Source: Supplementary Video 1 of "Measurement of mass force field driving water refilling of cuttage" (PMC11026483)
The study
The authors cut willow branches (Salix babylonica, 10–12 cm long, about 2 mm diameter), leave them in indoor air for about 0.5 h so that cavitation occurs, then insert them in water and image them by fast synchrotron X-ray micro-CT without contrast agent, to measure water movement in the first seconds.

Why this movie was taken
It is the 3D time course of one cutting. The grey disc is a phase-contrast CT cross section; the paper says the black round holes in such slices are vessels. Blue is most likely the move contrast signal, which the paper uses to map refilled water (the colour is not explained). The bottom is presumably the end nearer the water. The cutting spun at 240 rpm, giving one CT set per 125 ms; the printed clock runs from 0.500 to 7.750 s, about 0.25 s per frame. Imaged height about 2.5 mm (1024 slices of 2.5 µm). Scale bar 200 µm.

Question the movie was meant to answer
Where in the cutting does the water signal appear, and how does its distribution change over time?

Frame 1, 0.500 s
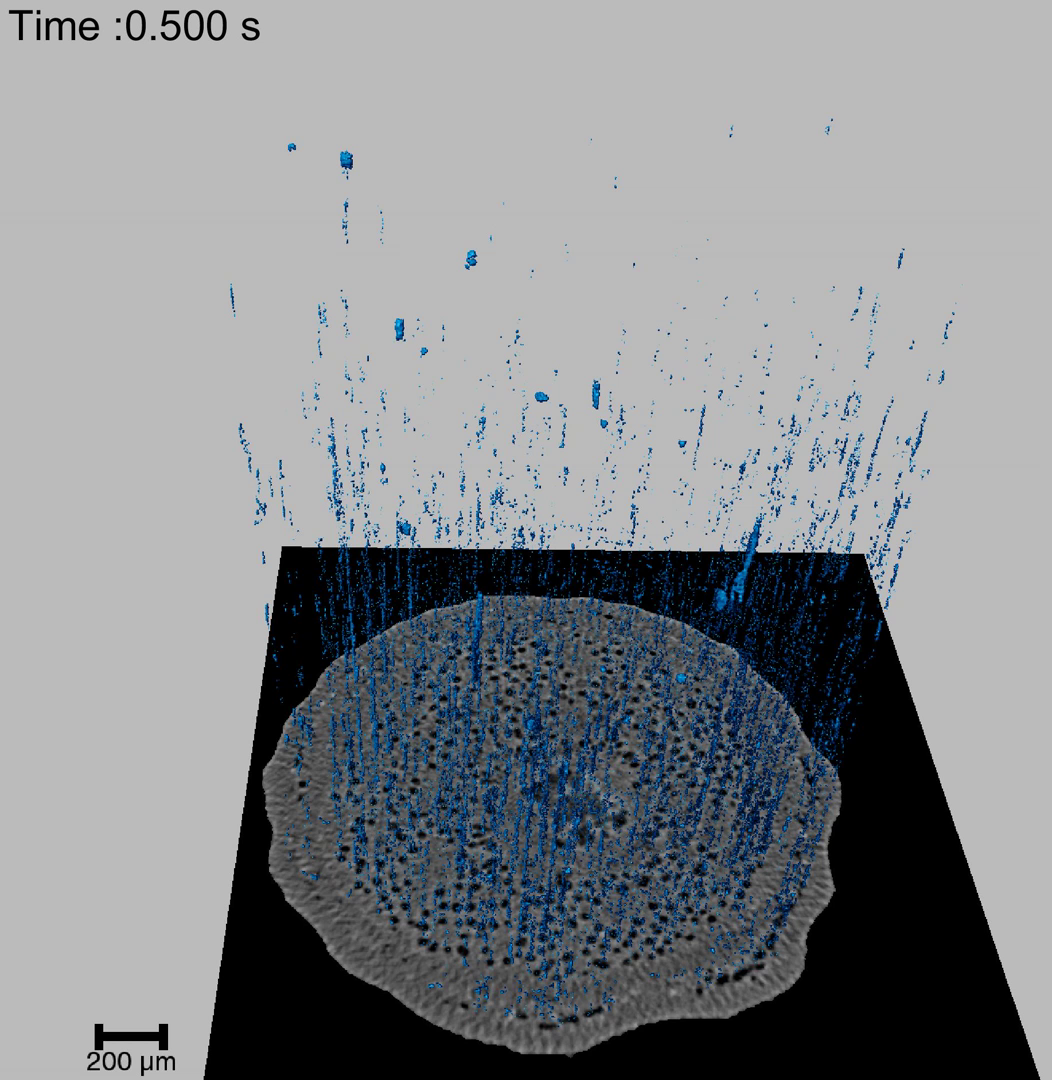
This is a cut willow stem, whose wood carries water through vessels: tubes of dead, end-to-end cells with lignified walls, connected sideways by pits. The cross section shows hundreds of these open lumens scattered through the wood around a small central pith, with cambium and bark outside. In an intact plant, transpiration pulls continuous water columns up these tubes under tension. Cutting and drying let air in and break the columns, and the dark lumens in the slice fit gas-filled vessels, though the slice may not be updated with the clock.

The experiment asks how water re-enters once the cut end is wetted. Capillarity in opened vessels can act within seconds, whereas osmotic refilling driven by living parenchyma is usually thought to be much slower, so early entry would probably be mainly physical.

At 0.500 s most of the move contrast signal forms thin, broken threads along the stem axis, dense near the presumed water end and sparse higher up. Water entering many conduits in parallel could give this, but so could slight displacement of vessel walls, and a few specks lie over the bark, outside the conducting wood. Two thicker strands already rise from the lower part of the stem, and a few compact bodies lie higher up; these are better candidates for water columns and isolated plugs.

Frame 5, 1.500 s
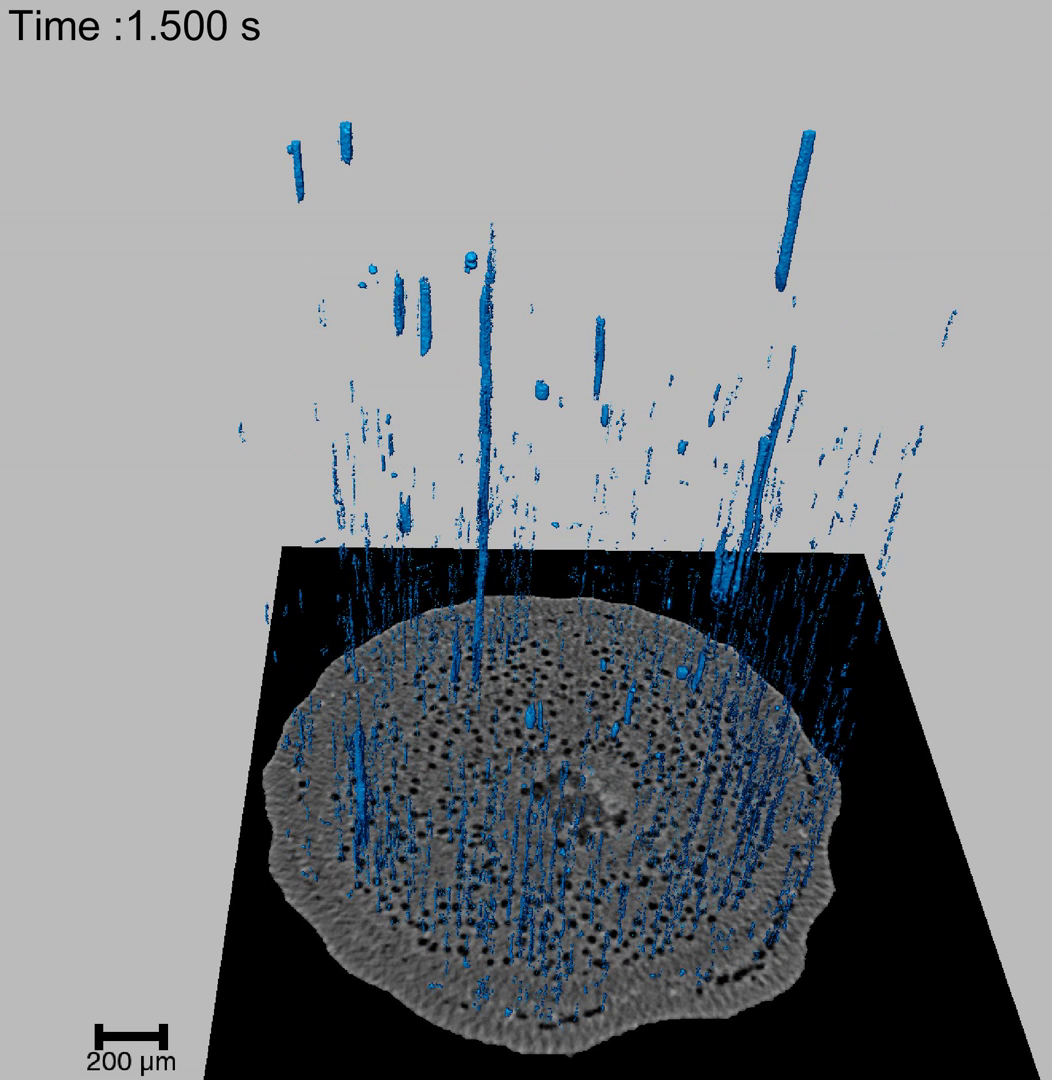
Water is filling a few individual vessels rather than advancing as one front across the wood. One column lengthens up a conduit by about 1 mm between 0.5 and 1.0 s, then by only about 0.4 mm by 1.5 s. A streak on one flank of the stem also climbs (axial strands there look inclined only through the perspective), but its tip stalls after about 1.0 s while thicker strands grow beside its base. Seconds-scale advance fits physical, capillary-driven entry, and the slowing would fit viscous drag, trapped gas or a narrowing in the conduit, which the movie cannot separate.

Water also gathers in separate places. A long segment high in the stem appears at 0.75 s, before the streak below comes near, and extends upward by 1.0 s to a flat-cut top, so it has probably reached the limit of the imaged volume. Several compact bodies elongate along the axis like growing plugs. They may be fed sideways through pits, as discontinuous columns are in rewetted maize leaf vessels (PMC4921478), although unchanging water below them might give no signal. In the near wood another strand becomes distinct by 1.5 s.

The fine threads thicken at 1.0 s and then thin sharply, too briefly for vessels filling, so slight stem movement is likelier.

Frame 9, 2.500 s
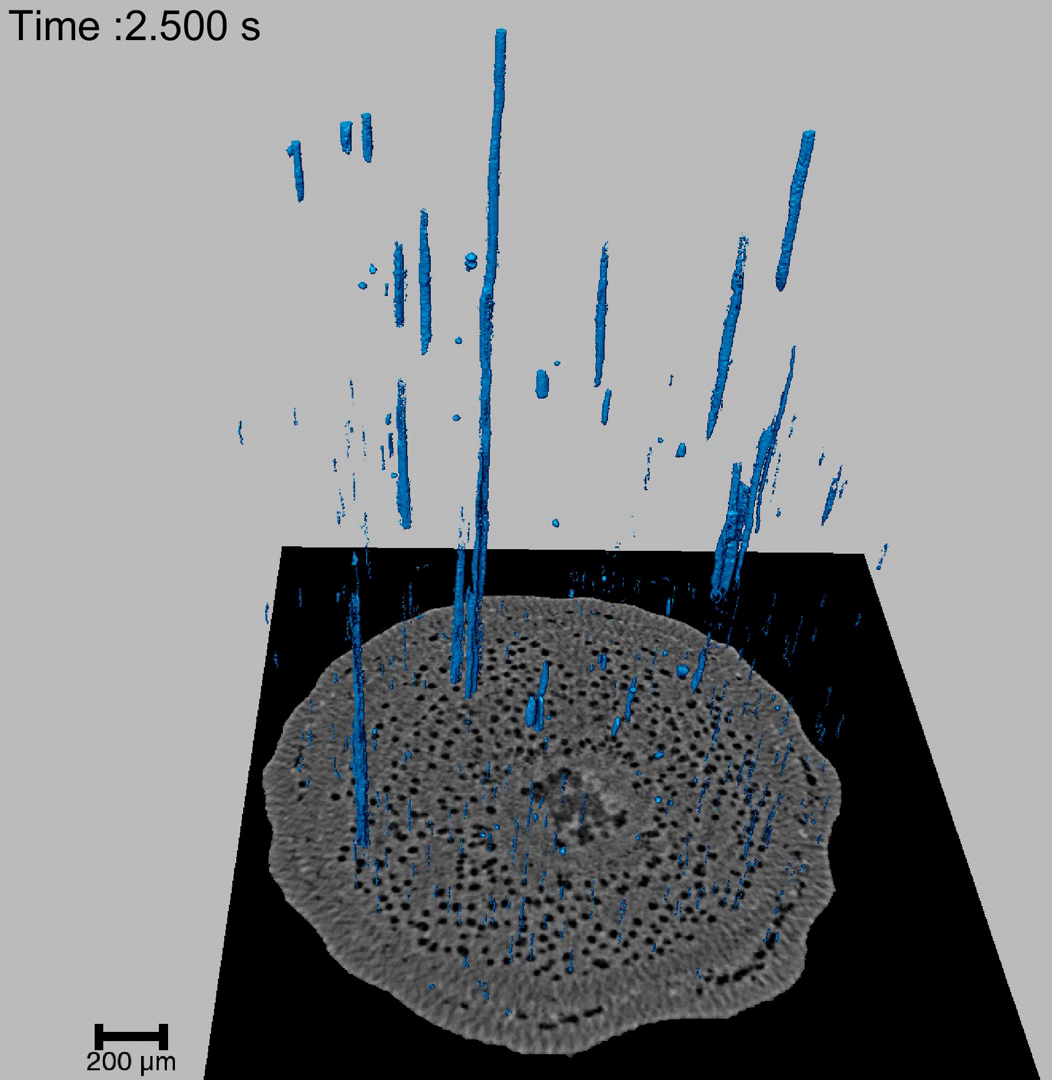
Water is advancing through each vessel in steps rather than at a steady pace. The longest column had slowed near a small sideways kink. Between 1.5 and 1.75 s it shot upward by about half a millimetre, roughly 2 mm/s. The kink probably marks a junction between vessel elements or neighbouring vessels, where a meniscus could pin until pressure drove it through; refilling menisci are known to stop and then accelerate at perforation plates (PMC6331423). From 2.0 s its top is cut off flat, so the column has probably reached the top of the imaged volume rather than stopped.

Other conduits start at different times. A new column on the flank lengthens from about 1.75 s, strands thicken in the flank bundle and rise beside the main column's base, and the strand in the near wood, static since it appeared, jumps upward at 2.5 s. The high segment stays unchanged.

Most growing segments extend upward from a nearly fixed lower end. Many may therefore be menisci advancing above water already in place, although local inflow through pits remains possible.

The fine threads fade further without becoming columns, so they were probably mostly noise or slight stem movement.

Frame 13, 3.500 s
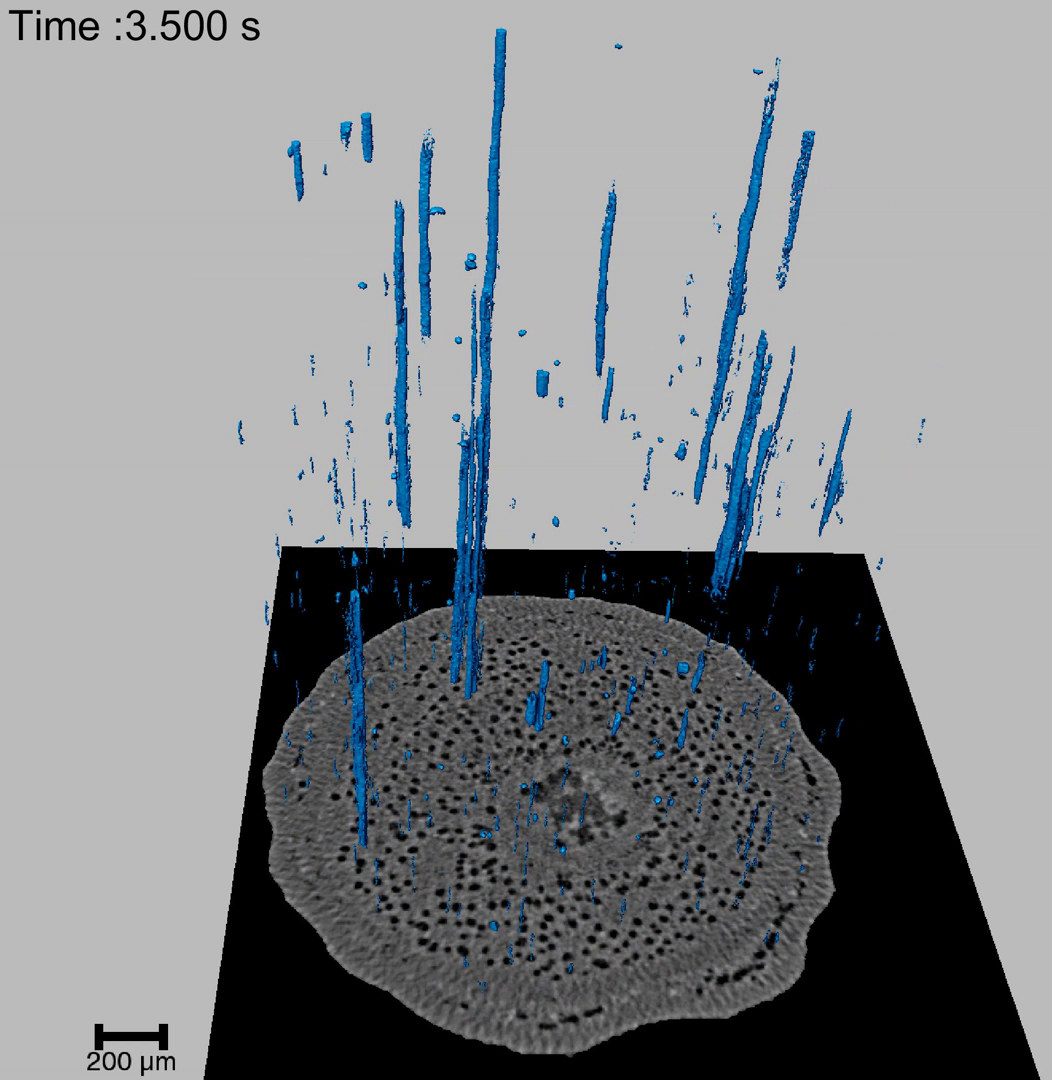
Water is now entering more vessels, and in at least one it spreads both ways. The tall flank column climbs strongly while its lower end also creeps toward the water end. A meniscus advancing only from below would not move that end downward, so sideways inflow through pits into a gas-filled stretch of vessel looks plausible here; rewetted maize leaf vessels fill upward and downward from such inflow (PMC4921478). Hidden water beneath remains possible.

The thick column of the flank bundle, still short at 2.5 s, rises far beyond its old tip. Of two stacked segments, the lower reaches the upper by 3.0 s and then continues beside it as a parallel strand, so they are probably neighbouring vessels rather than one. Beside the tallest column, strands climb rapidly after 3.0 s, suggesting water is recruiting a cluster of adjacent, perhaps pit-connected vessels.

At 3.0 s a short sideways stub appears on an upper column, just below its advancing tip, perhaps where water meets a contact with a neighbouring vessel.

The high segment keeps its length but turns thin and grainy by 3.5 s. Its water may be draining or redistributing, although weakening contrast could look the same.

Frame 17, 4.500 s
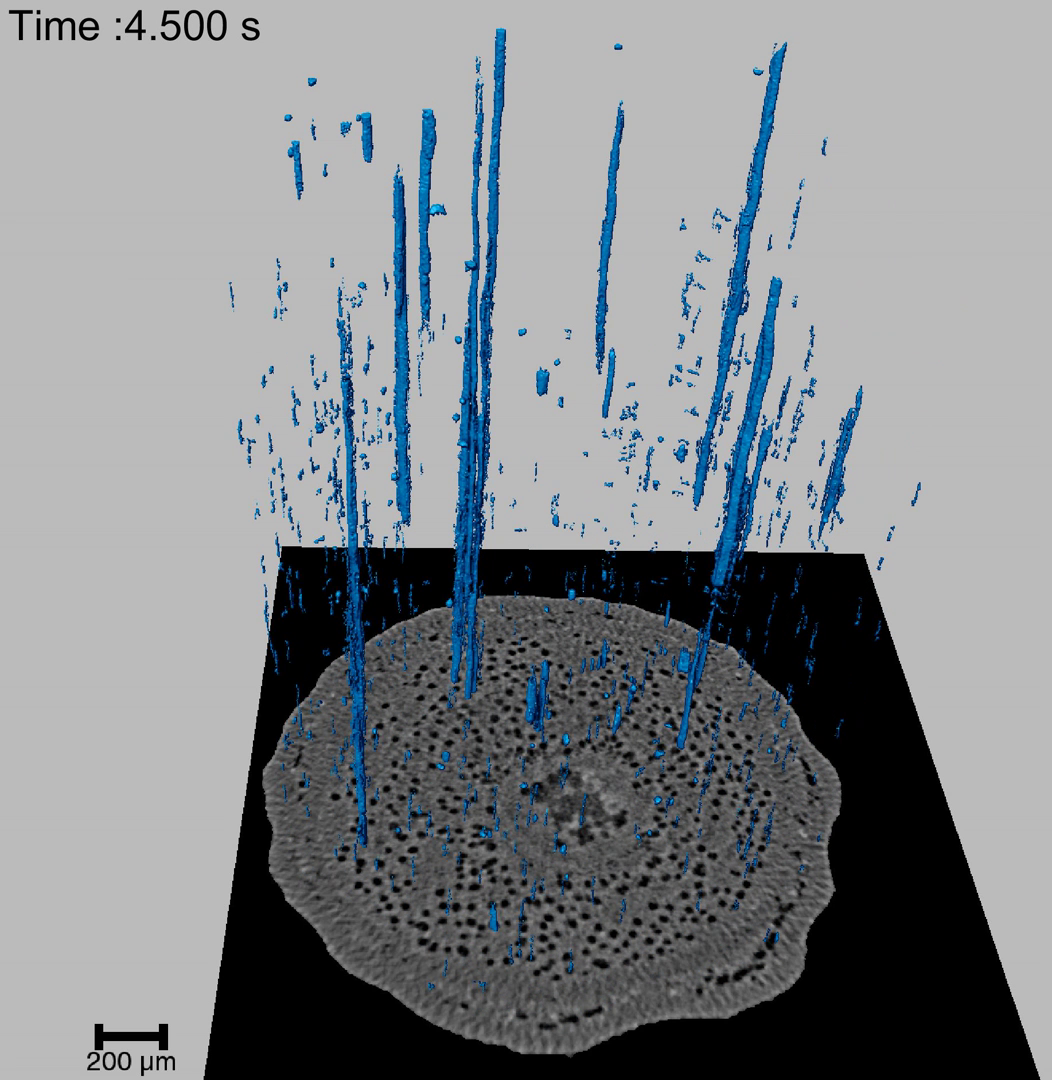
Water keeps recruiting new vessels while several earlier columns run up to the top of the imaged volume. The large column in the near wood makes one of the biggest gains, climbing about 1 mm above a fixed lower end, mostly after 3.75 s. A thin strand beside the tallest column also rises, nearly to the same height, which fits adjacent vessels filling in turn, though this cannot show that pits connect them. The thick column of the flank bundle climbs until about 4.0 s and then halts partway up its vessel. The tall flank column ends in a flat top from about 3.75 s, so its lack of further gain probably means that it has left the volume; its lower end no longer descends.

Below the flank bundle, a separate short strand lengthens upward and almost meets the bundle's base by 4.5 s. Water there is probably closing a gas-filled gap, either in one vessel or between overlapping ones.

The high segment breaks into specks by about 4.0 s. Its water may have drained or moved on, or a motion-based signal may fade some seconds after water arrives; this movie does not decide.

Fine threads multiply again, mostly toward the stem's periphery, where slight rotation would displace vessel walls most.

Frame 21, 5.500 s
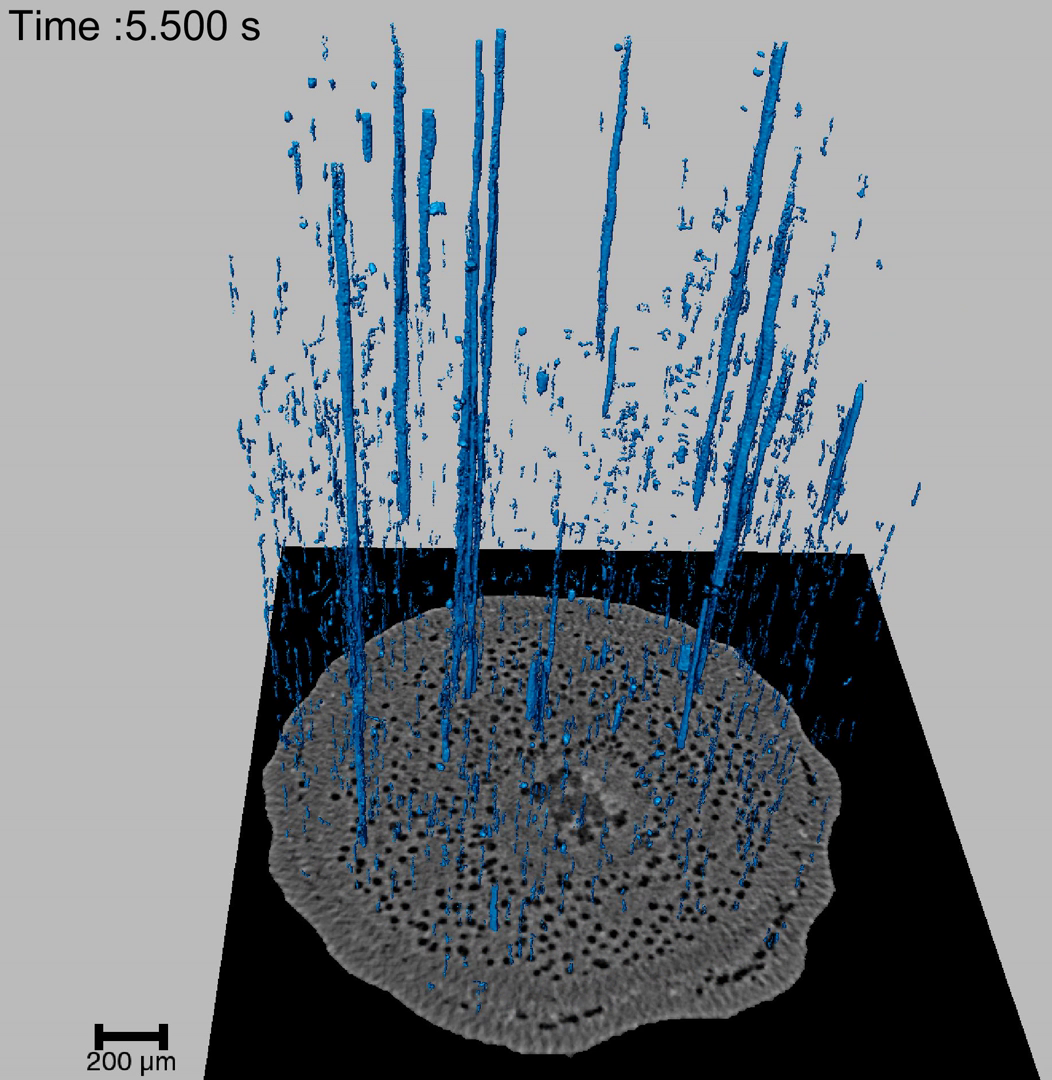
Water stalls in some vessels, then surges on, so refilling remains stepwise five seconds into the record. The pair of stacked columns only creeps until 4.75 s, jumps upward by 5.0 s and slows again as it nears the top of the imaged volume. The thick column of the flank bundle, halted since about 4.0 s, keeps its blunt tip until 5.0 s; broken signal then appears above it at 5.25 s and joins it by 5.5 s. Such holds and releases fit menisci pinned at perforation plates, where refilling is known to stop and then accelerate (PMC6331423), though trapped gas slowly escaping would also delay them.

Other vessels fill more smoothly: the large column in the near wood climbs throughout, and the mid-stem column advances at an almost constant rate toward a compact body above it, perhaps joining water in the same vessel. On the far side of the pith, a new thin strand rises above a short body from about 5.0 s, and a short strand in the wood nearest the viewer lengthens slowly.

Fine threads multiply across the interior too, no longer mainly at the periphery. Slight whole-stem displacement remains likelier than simultaneous filling.

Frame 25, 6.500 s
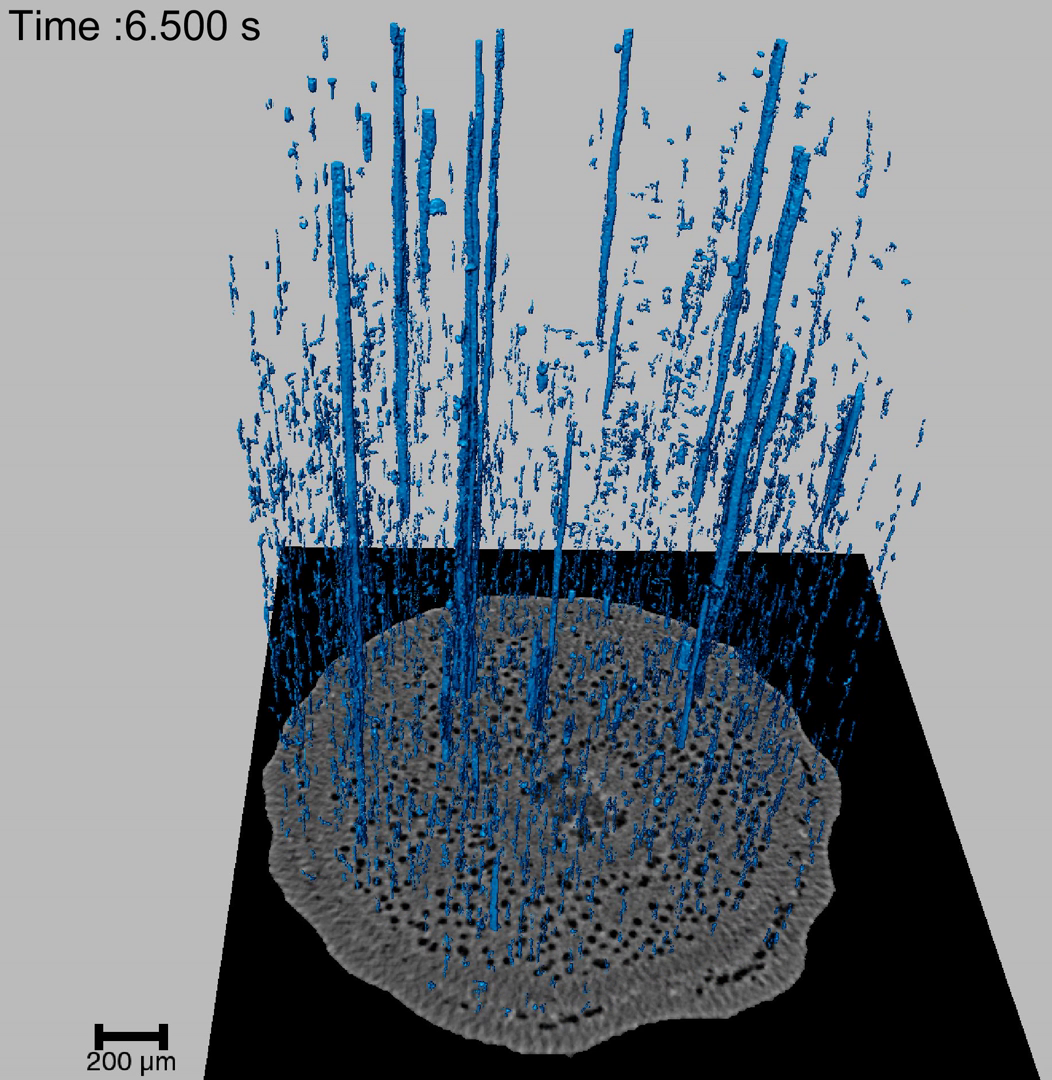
Most of the large columns no longer lengthen within view over this second, while the signal within several of them becomes continuous. In the flank bundle, the broken stretch above the thick column turns solid by about 6.0 s. The shorter strand beside it and the top of the large column in the near wood also consolidate into blunt ends. Partly wetted lumens may be filling completely, or the move contrast signal may be building up after water has arrived, so some jumps I described could be mistimed.

The near-wood column has ended its long climb at the same height in the stem as the tallest column, once perspective is allowed for. Its water has therefore probably left the imaged volume, and its apparent stop need not mean that flow has ceased.

Beyond the pith, the thin strand still rises strongly until about 6.25 s, then barely gains, with its tip well inside the volume, so individual vessels are still being recruited late and can halt partway.

Fine threads multiply throughout the stem without forming columns; slight displacement or noise remains likelier than mass filling.

